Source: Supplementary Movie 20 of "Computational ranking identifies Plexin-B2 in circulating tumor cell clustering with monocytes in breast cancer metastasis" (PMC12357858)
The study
The authors remove or reduce PLXNB2 in breast cancer cells and test what this does to tumor cells' contacts with each other and with white blood cells, in culture, in mice and in patient blood samples.

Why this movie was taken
It is the PLXNB2 knockout condition of a co-culture assay; a separate movie shows PLXNB2 wild-type tumor cells. Human MDA-MB-231 triple-negative breast cancer cells (green, carrying a luciferase-eGFP reporter) are mixed with human THP1 monocytic cells (yellow; how they were labelled is not stated) at 1 tumor cell to 4 monocytes. The mixture is in suspension in a well of a 96-well plate coated with PolyHema and filmed in an IncuCyte live-cell imager. Single field, 1.70 x 1.27 mm; scale bar 300 µm. There are 15 frames and no printed clock. The methods say such assays were monitored for 24 h, but the interval and the span of this movie are not stated.

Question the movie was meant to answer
How are tumor cells lacking PLXNB2 and monocytes arranged relative to one another over time in a mixed suspension?

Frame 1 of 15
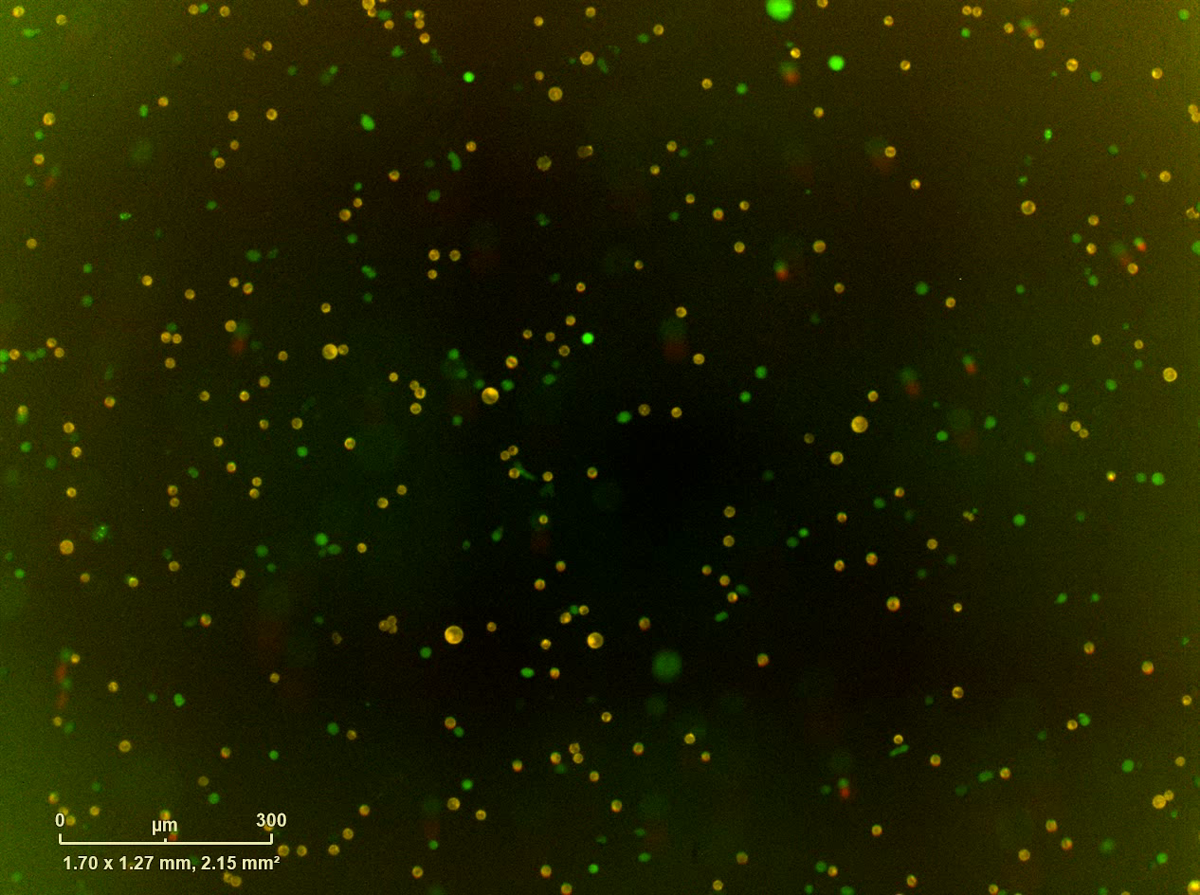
Tumor cells and monocytes have been mixed in suspension and are still almost entirely separate. PolyHema denies them a surface to grip, so lasting clusters should have to form through cell-cell adhesion after chance encounters. Settling and convection can also bring cells together without bonding. MDA-MB-231 cells are mesenchymal-like and lack classical cadherins (PMC2656544); THP1 monocytes normally grow unattached and can adhere through integrins and other surface receptors. Plexin-B2 is known elsewhere as a receptor for class 4 semaphorins (PMC5539317), and in fibroblasts it moderately promotes aggregation by binding Plexin-B2 on the facing cell (PMC1215486), so it could support contact by signaling or by direct binding. With it removed from the tumor cells, the experiment asks which contacts remain: tumor-tumor, monocyte-monocyte or mixed.

Most eGFP-positive tumor cells and labelled monocytes lie singly, with monocytes the more numerous, as expected from the 1:4 mix. Most cells are rounded, consistent with lack of substrate attachment. Monocytes form a few pairs and one tight trio, and a few tumor cells lie beside monocytes, but a single projected view cannot show that these neighbors adhere. Blurred, offset two-signal pairs are probably floating cells that moved between channel exposures, so I would not count them as mixed contacts. This is a dispersed baseline for judging later aggregation.

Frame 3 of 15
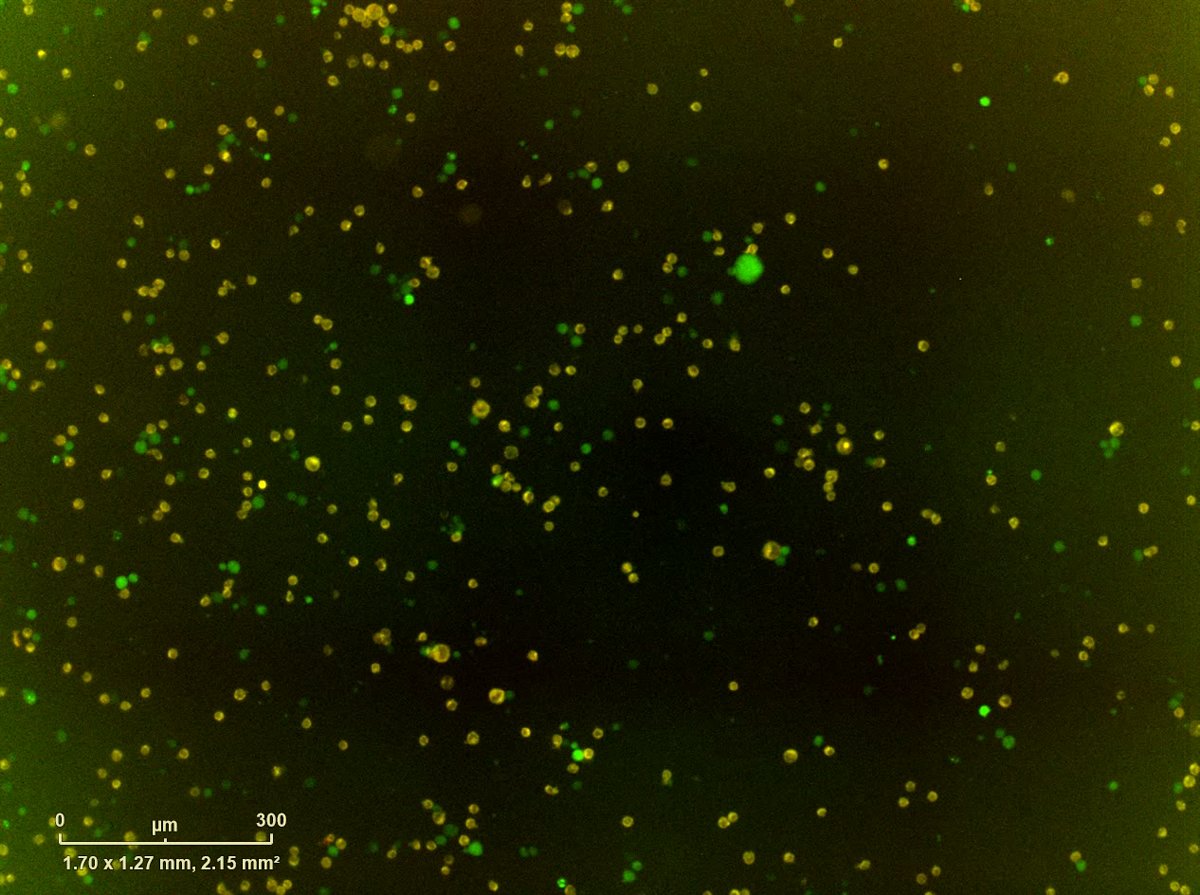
The mixed cells are settling and gathering into small, loose groups, but most are still single. Many more monocytes are sharply visible, mainly between frames 2 and 3, while the blurred, offset pairs from the start have nearly gone. Cells sinking or drifting into the focal layer would explain both; such an abrupt increase across the field is unlikely to be division.

Monocytes form pairs, short rows and a few looser patches. Some tumor cells sit in mixed groups: one large monocyte has two or three tumor cells against it, and a brightly eGFP-positive tumor cell is flanked by monocytes. Another bright tumor cell stays beside dimmer tumor cells and a monocyte from frame 2 to 3, so some proximity lasts. Losing tumor-cell PLXNB2 therefore does not prevent mixed proximity, though settling alone could produce it. If adhesion holds these groups, other receptors, perhaps integrins, would have to contribute. Whether knockout weakens contact requires the wild-type comparison.

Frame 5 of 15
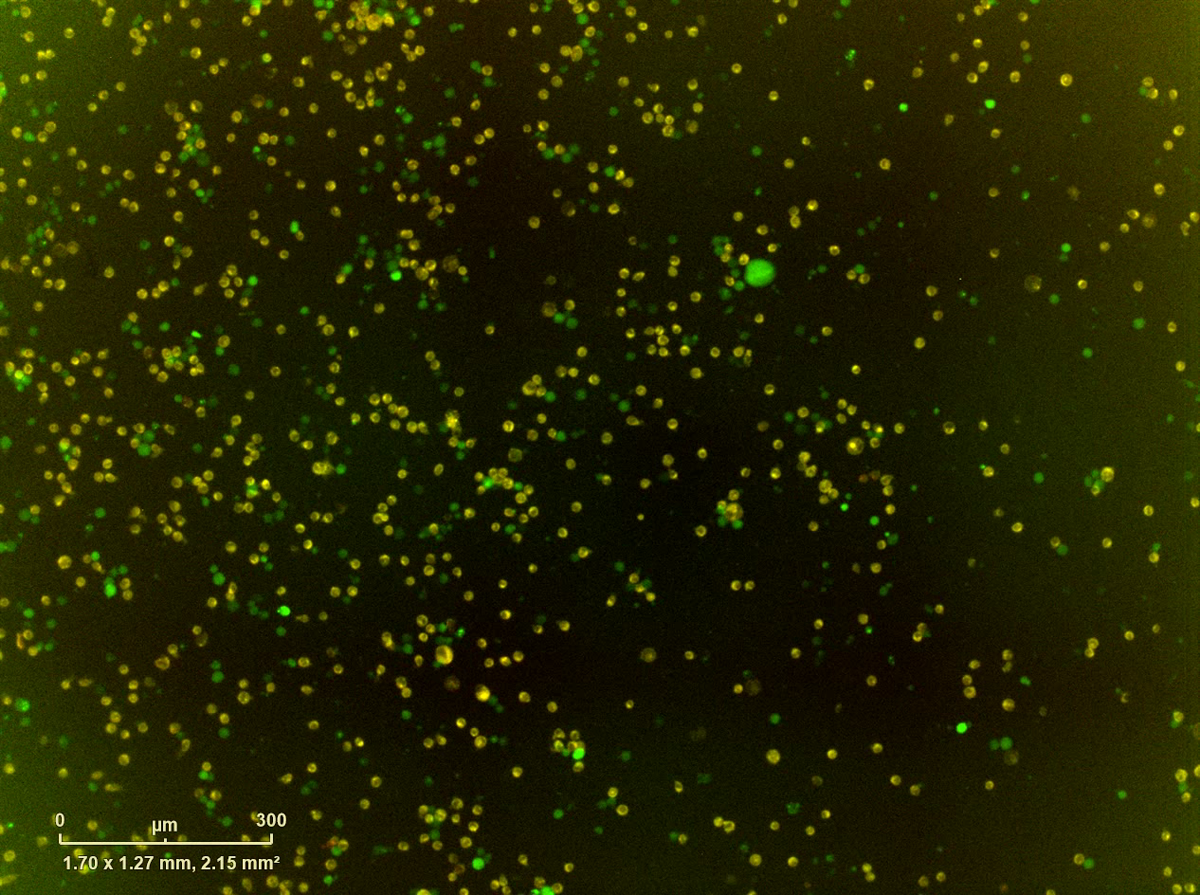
Some mixed contacts now look like real adhesion, because tumor cells and monocytes travel together. The large monocyte with tumor cells against it moves about 80 µm as a unit, turning on the way, and has more cells around it by frame 5. A second monocyte moves roughly 65 µm between frames 4 and 5 with its tumor-cell cluster. Over the same steps roughly three-quarters of monocytes stay within about 14 µm of where they were. Local flow is still possible, but this makes settling alone a weaker explanation for these groups. PLXNB2-null tumor cells therefore probably retain some ability to bind monocytes through other, unidentified receptors.

Cell density has also risen sharply, nearly doubling in both halves of the field, so the half that was already fuller stays the more crowded. That rapid gain again fits settling and lateral drift better than division, and it raises the chance of encounters. Small mixed clusters persist and enlarge, including monocytes crowding around a bright tumor cell, yet most cells stay single or in loose patches, so encounters evidently outnumber stable attachments.

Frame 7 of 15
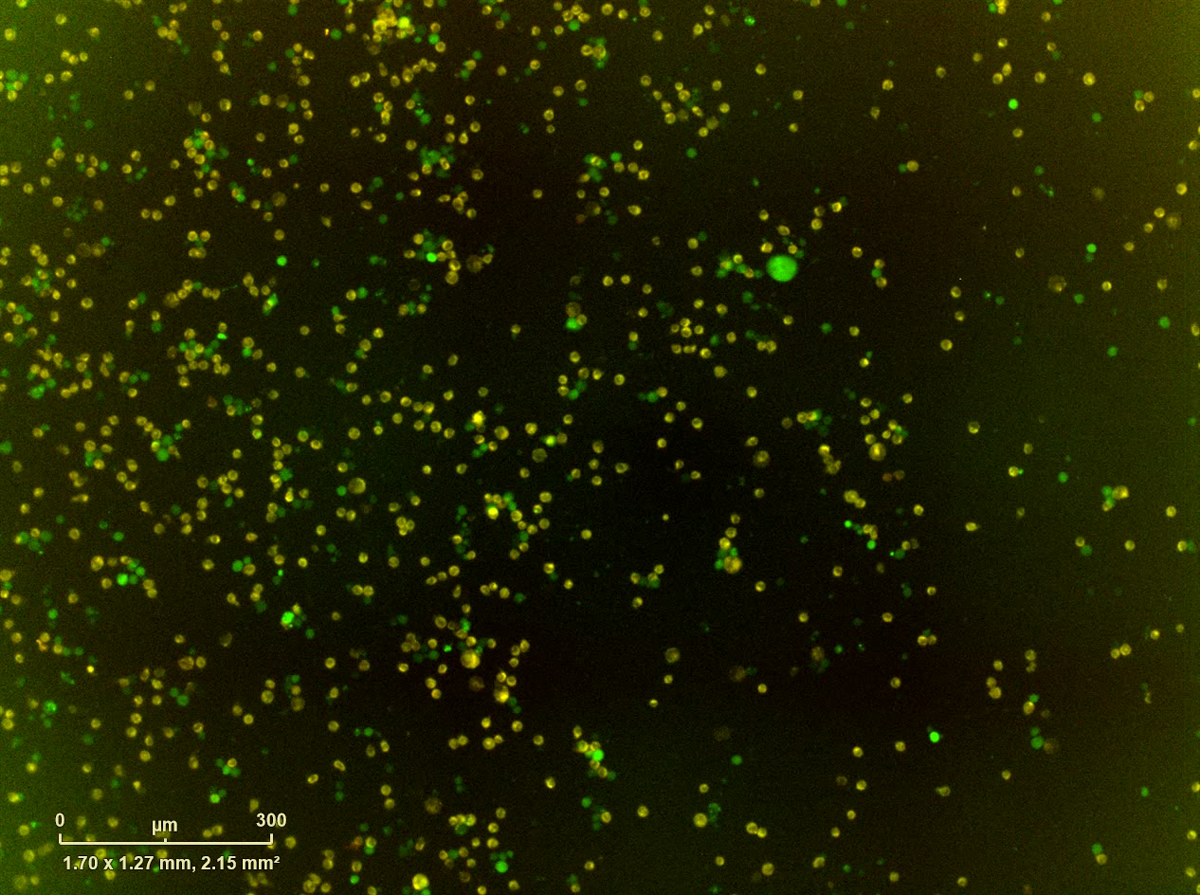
Small groups of tumor cells are tightening, and monocytes tend to sit at their edges. Between frames 5 and 7, several loosely spaced eGFP-positive cells close into compact pairs and clumps, some with monocytes against them, while a nearby monocyte-only patch stays loose. This suggests that PLXNB2-null tumor cells still hold one another as well as some monocytes. In other work MDA-MB-231 cells form stable clusters in suspension without cadherin junctions, by hyaluronan bound to CD44 (PMC12881594), which is one candidate here, though the movie cannot identify the molecules.

The large monocyte with attached tumor cells strengthens the adhesion reading. The cluster moves about 70 µm by frame 6 and rearranges, apparently picking up a neighboring monocyte, and its tumor cells remain in contact at frame 7. Its contacts therefore appear durable yet flexible. Most other cells hardly move between these frames; the shift of the whole field by about 37 µm between frames 6 and 7 is equal everywhere and is probably a change of camera position, not cell drift. The cluster's travel through resting neighbors is therefore informative.

Overall density changes much less than before, so the tightening is unlikely to reflect settling of new cells alone. Most monocytes remain single or loosely grouped, and no large mixed aggregate has formed.

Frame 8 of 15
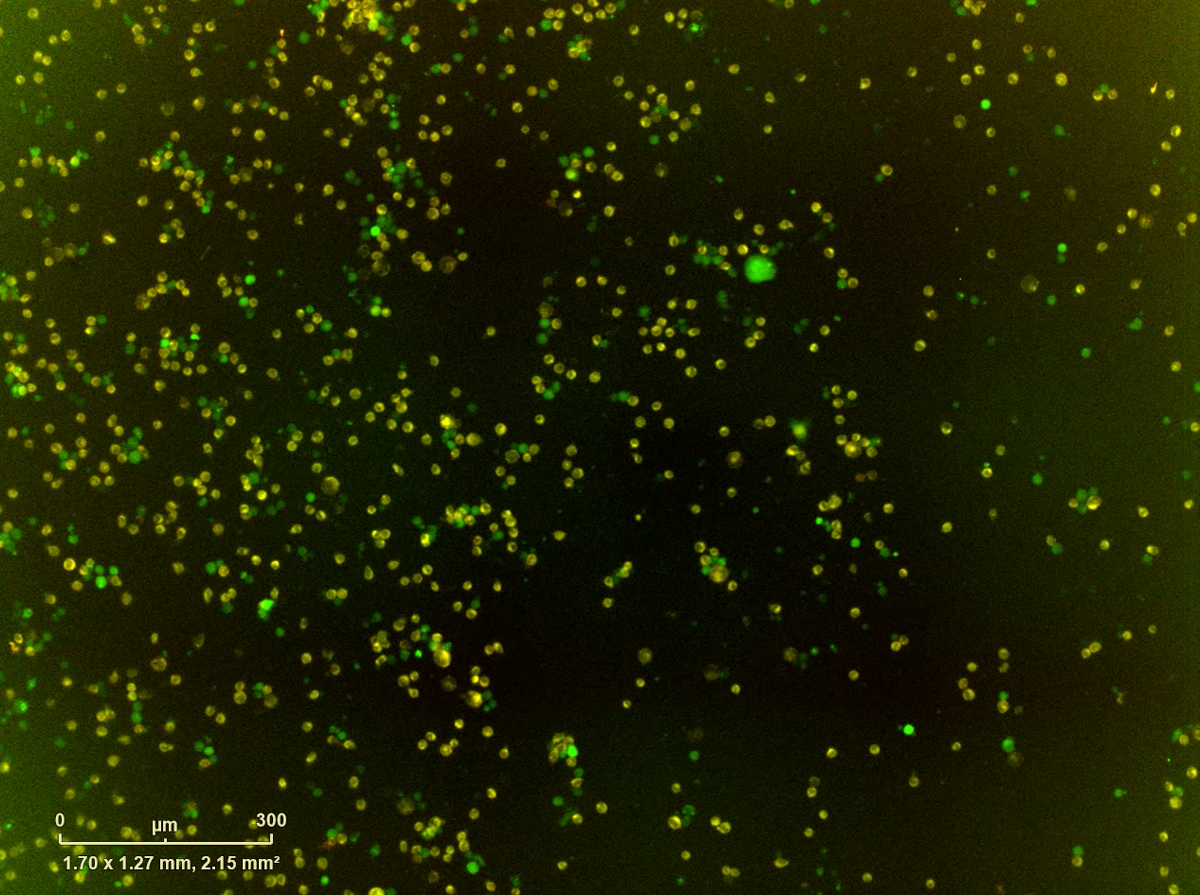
Contacts are now being sorted by whether they hold: a few groups travel together through neighbors that hardly move, and other neighbors come apart. Nearly every cell appears displaced by about 38 µm in one direction, but this is uniform across the field and reverses the previous shift, so it is probably the camera's position and says nothing about flow or adhesion. Beyond it, most cells stay where they were. One bright tumor cell, however, moves about 55 µm relative to them and appears to keep its dimmer tumor neighbors, while a large monocyte that had been nearby stays behind. Tumor-tumor bonds therefore probably hold there, whereas at least some monocyte proximity was only loose crowding.

Other mixed groups become more compact. The long-followed large-monocyte cluster now has tumor cells grouped with monocytes around them, and a smaller cluster near the lower edge gathers monocytes closely against its bright tumor cell. Such rearrangement fits cells rolling over one another while remaining attached, so PLXNB2-null tumor cells probably keep some monocyte binding. Density barely changes, many monocytes remain single, and groups stay small.

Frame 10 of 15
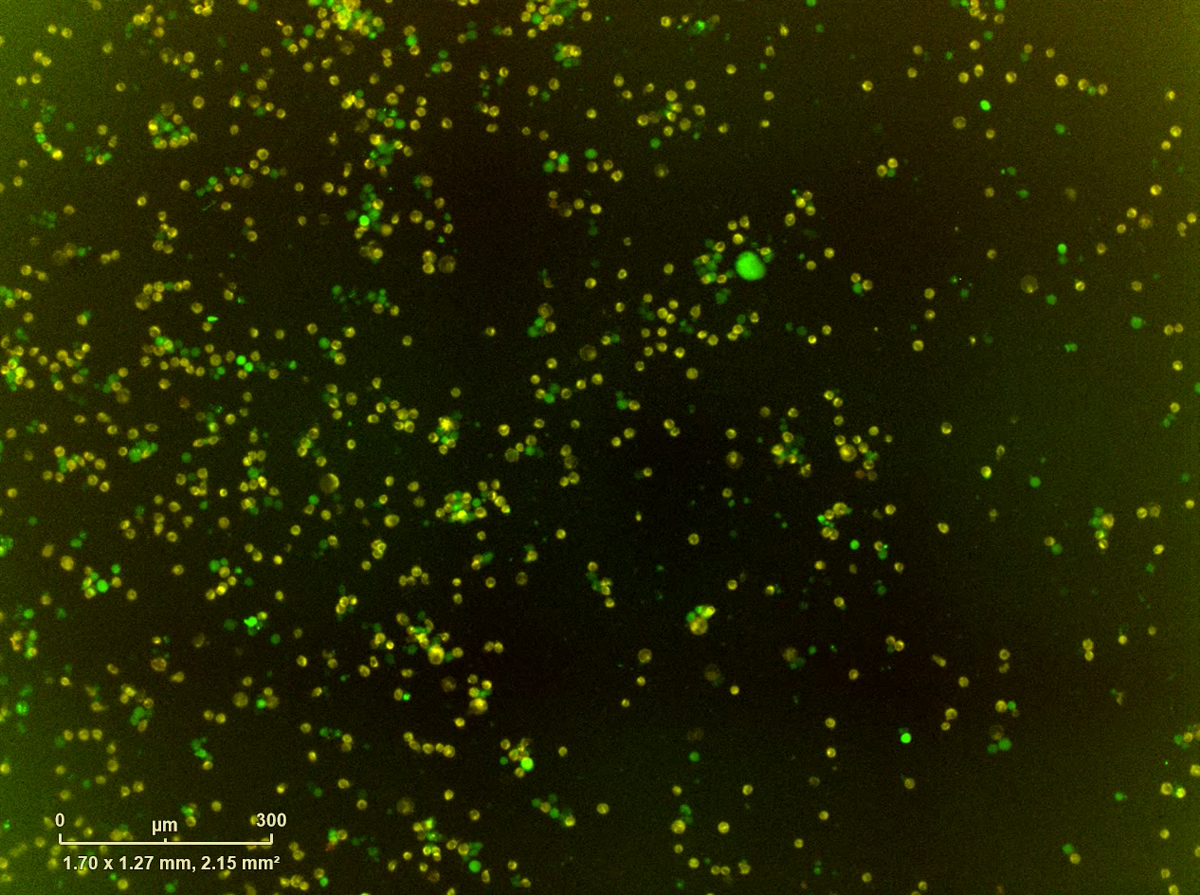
PLXNB2-null tumor cells and monocytes are now consolidating into a few denser mixed aggregates. Near the middle of the field, a loose line of both cell types draws in by frame 9, its tumor cells packing together with monocytes alongside, and becomes a compact clump of roughly a dozen cells by frame 10. A small group just above it also tightens. Because these cells close up locally while nearby single cells stay apart, and cells cover no more of the field than before, adhesion after collision explains this better than flow or new arrivals. The bonds could be passive receptor binding or contacts tightened by actomyosin; the movie cannot separate these.

A large monocyte also travels about 75 µm with tumor cells pressed against it, supporting durable mixed binding. So does the bright tumor cell near the lower edge: it moves about 55 µm between frames 9 and 10, and the monocytes packed against it come along, spreading only slightly, while most cells around them stay in place. Many other monocytes remain single or in loose patches and rows, so stable attachment is still selective.

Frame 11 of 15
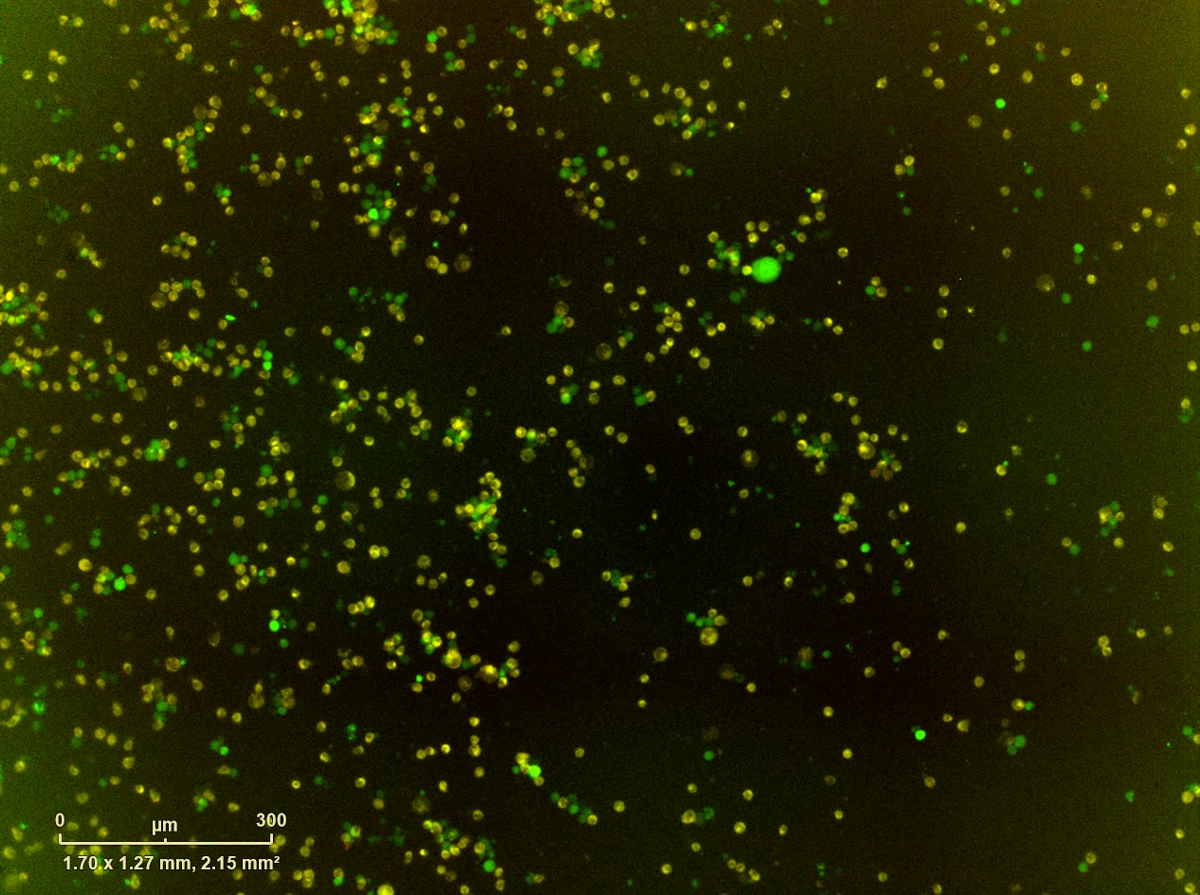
The mixed aggregates persist as flexible bodies while some monocyte-only groups come loose. The roughly dozen-cell clump keeps its tumor-rich core, while the monocyte row beside it appears to swing around its edge. The row therefore seems tethered to the clump, and its contacts probably pivot or slide rather than lock.

Two groups, each built around a large monocyte with tumor cells, come closer together, from about 90 to 55 µm apart. The second group does the moving, by about 45 µm, and turns while retaining its tumor cells; the first stays almost in place, as do most cells nearby. Aggregates may therefore grow by meeting one another as well as by gaining single cells, but these two have not clearly fused. A nearby elongated mixed clump also rounds up.

In contrast, a monocyte cluster opens into a curved chain, and a row of about five appears to break apart. PLXNB2-null tumor cells probably anchor the more durable groups through remaining receptors, although most monocytes stay outside them.

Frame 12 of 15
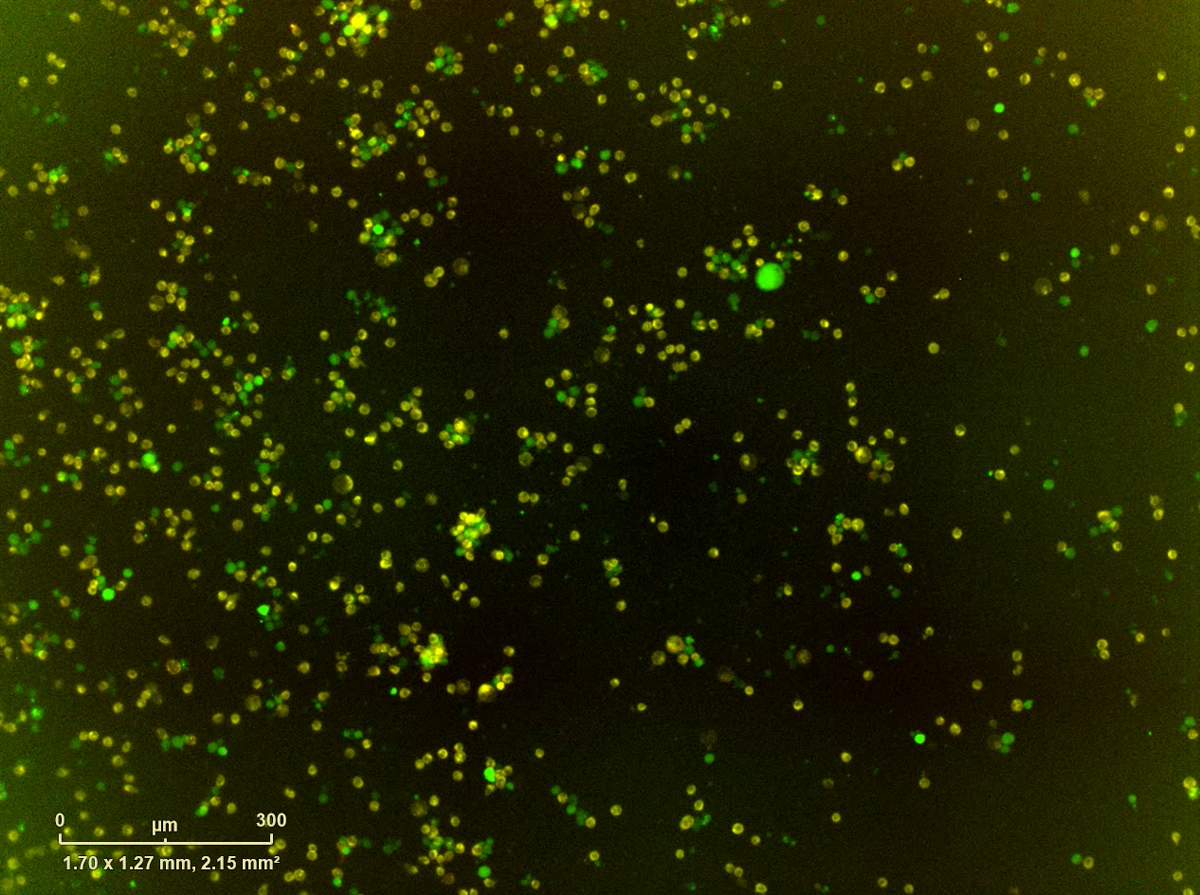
Mixed aggregates are compacting, though partly by shedding cells. The roughly dozen-cell clump's core shortens from roughly 90 to 75 µm. The monocyte row that had swung around it now seems to pack against its tumor-rich core, but the few cells trailing from the opposite side, which made the group about 120 µm long, mostly end up just outside it. The row's return supports tethering, with cells probably sliding over one another to gain more contacts, whereas the trailing cells were probably only close by; active contraction is possible but not shown.

Nearby, the first large-monocyte group also draws its tumor cells and monocytes into a tight, overlapping cluster, probably stacked in depth. The second group keeps its tumor cells but ends up about 95 µm away, so its approach was temporary and does not support growth by fusion. PLXNB2-null tumor cells thus still take part in compact mixed clusters, although many monocytes remain outside them.

